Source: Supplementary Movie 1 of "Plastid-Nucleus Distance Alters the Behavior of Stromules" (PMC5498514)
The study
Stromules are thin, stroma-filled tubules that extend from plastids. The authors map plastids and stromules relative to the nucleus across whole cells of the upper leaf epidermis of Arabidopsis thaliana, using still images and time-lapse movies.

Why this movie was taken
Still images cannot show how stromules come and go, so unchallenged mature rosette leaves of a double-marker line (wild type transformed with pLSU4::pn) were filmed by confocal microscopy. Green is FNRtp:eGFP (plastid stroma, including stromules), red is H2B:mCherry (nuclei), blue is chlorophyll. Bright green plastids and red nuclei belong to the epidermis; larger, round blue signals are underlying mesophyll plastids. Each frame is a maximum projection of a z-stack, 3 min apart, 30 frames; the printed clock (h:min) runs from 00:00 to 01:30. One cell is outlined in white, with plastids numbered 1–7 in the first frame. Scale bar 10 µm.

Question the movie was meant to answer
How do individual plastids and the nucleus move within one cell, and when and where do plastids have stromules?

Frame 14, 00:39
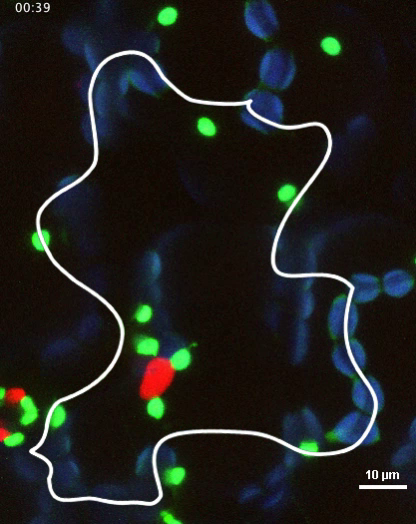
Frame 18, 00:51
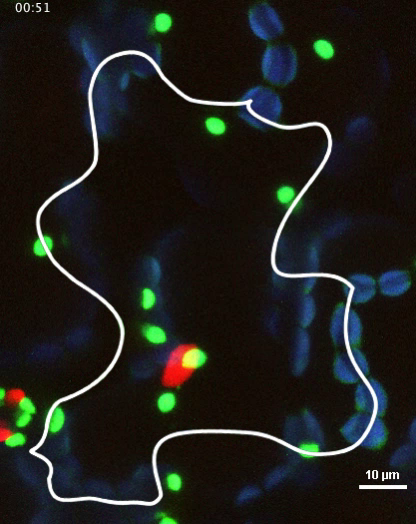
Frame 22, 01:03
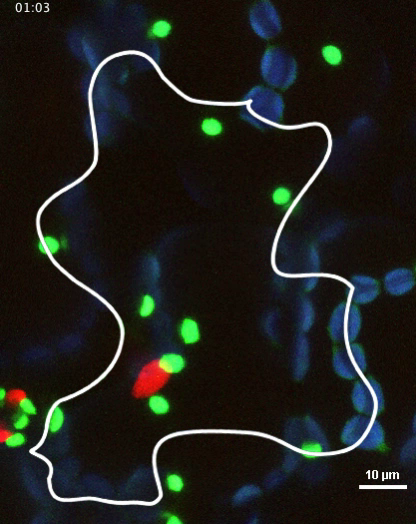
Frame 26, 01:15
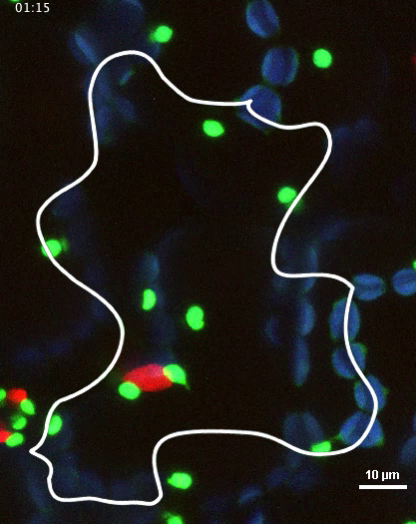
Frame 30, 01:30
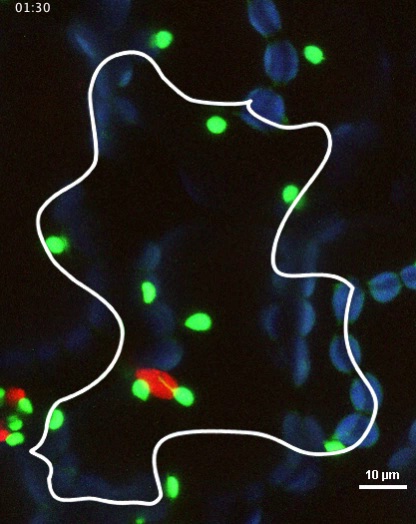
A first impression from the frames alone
Plastid 5's outward protrusion twice came before nuclear movement in the same direction. Frames: plastid 5 formed an outward stromule or beak at 00:36-00:42, and the nucleus then travelled toward that side until 00:51. It formed another at 01:15-01:21; by 01:24 its body lay where the tip had been and the nucleus had shifted about 4 µm the same way. Counter-examples: at 00:03-00:06 and 00:54-00:57 it protruded outward while the nucleus went elsewhere, so those look trailing. Established: in other work plastids attached to pavement-cell nuclei can move them in strong blue light. Inference: some stromules may be the leading, load-bearing end of a plastid that tows the nucleus, while others only trail. The two classes might be told apart by whether the tip leads or marks a former body position.

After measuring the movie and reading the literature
Plastid tips sometimes precede nuclear shifts; towing unproven
In one Arabidopsis leaf cell, a plastid beside the nucleus pointed a short tube outward in four episodes and the nucleus then shifted that way in three, but only one episode cleanly fits the plastid leading the nucleus and none shows that it pulls.

The tests that could show towing (cutting the tube, sampling every few seconds, an actin marker, mutants, many cells) cannot be run on these movies. What can be measured is one plastid in one cell, and most of it does not favour towing.

Plastid 5 pointed outward in four episodes, and the nucleus then shifted that way in three. The tips are real, and the shifts exceed the jitter of stationary plastids.

In the reader's first event the tip begins within 0.4-0.8 µm of a place the plastid had just left, so it starts as trailing; it later turns to new ground. The nucleus moves 5.4 µm along the tip direction, the plastid 2.8 µm, and their distance halves. A plastid reeling the nucleus in is not excluded, but a plastid carrying it along is a poor fit.

The second event is the only clean one. The tip reaches new ground, and the plastid body later lies about 1 µm from it. Nucleus and plastid first move equally; the nucleus then jumps 4.2 µm at about 47 degrees to the tip, with plastid 6 moving too, and partly returns. Pulling and shared streaming look the same at 3 minutes.

The reader's counter-examples need amending: frames 2-3 lead, although the nucleus was already moving; frames 19-20 do not.

One result goes against my reading. Plastid 5's tips point toward the next nuclear step (+0.92 µm) and not the previous one (-0.16), first of 29 time shifts. It is uncorrected, comes from four episodes, weakens for long tips and is absent in plastids 4 and 6. Also, 6 of 11 large nuclear steps had no outward tip beforehand. Plastid 5 and nuclear steps correlate at zero lag, not one frame ahead.

Neither other movie clearly repeats it. In movie 2, 5 of 7 large steps had no outward tip, one had an opposed tip, and one a borderline aligned flag; the control for that measure worked in two of three plastids. Movie 3 has one ambiguous case.

The paper plots this cell (Fig 7E), counts 8.2% of stromules as facing away, and argues that the nucleus pulls stromules out (Fig 8). Nearest is PMC5815851, where chloroplasts follow their stromules. Left as new is one episode in which the nucleus goes too.

Most likely, inferred rather than seen, outward stromules mark held points of a plastid loosely coupled to a restless nucleus.

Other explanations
1. A leading stromule tows plastid and nucleus (about 15%). For: event 2, less cleanly frames 2-4; rank 1/29; attached plastids are known to drive nuclear avoidance in blue light. Against: 1 of 4 episodes begins trailing with the nucleus closing in, 1 of 4 reverses; the nucleus was already moving before frames 2-3 and moved as much as the plastid in 26-28; no effect for plastids 4 and 6; no repeat. A shortening tether could reel the nucleus in, so event 1 weakens towing but does not exclude it.

2. Chance coincidence (about 20%). For: 3 of 4 forward gives sign-test p about 0.31; 6 of 11 large nuclear steps had no outward tip. Against: rank 1/29.

3. Drift, projection or tracking artefact (about 5%). For: z-projection can hide depth and make overlap. Against: references nearly still, shapes clear by eye, frame differences at least 4.5 with no duplicates.

Streaming that carries nucleus and plastids 5 and 6 together is part of the main explanation and cannot be separated from pulling at 3 min.

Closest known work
Nearest: PMC5815851 (opened, passages): chloroplasts move in the direction of their stromules in N. benthamiana epidermis, also without immune induction. Same: the body goes where the tip pointed. Left as new: that the nucleus goes too, seen cleanly once.

PMC4911103 (opened, passages): plastids attached to pavement-cell nuclei mediate strong-blue-light nuclear avoidance. Same: plastids can move nuclei. Differs: light-directed; stromules not found in the passages.

PMC7209948 (opened, passages): stromule tips anchored at the nucleus retract and bring the plastid to it; the opposite arrangement.

PMC5498514 (source, opened): nucleus pulls stromules out.

Higa 2014, PMC3964046: not available, known only through citing papers. PMC10726010: abstract only.

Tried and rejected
Needed and not possible here: sampling under 10 s, cutting the tube, actin marker, chup1 or myosin mutants, many cells.

Run and against towing: distance change in event 1; tip against old body positions; one-frame lead; plastids 4 and 6; tip measure in movie 2. That last negative is weak: its control, inward stromules following earlier nuclear movement, gave +0.35 and +0.61 µm for two plastids but -0.39 for the third, and a frame-1 flag on the top plastid overlaps chlorophyll signal.

Run and against my reading: rank 1/29; lagged correlations of 0.20 (plastid 5) and 0.42 (plastid 3); no elastic return (r 0.02).

Not used: blue-channel drift, which returned zero throughout. Movie 3 frame 27: nucleus was re-entering the field when the tip became clear.

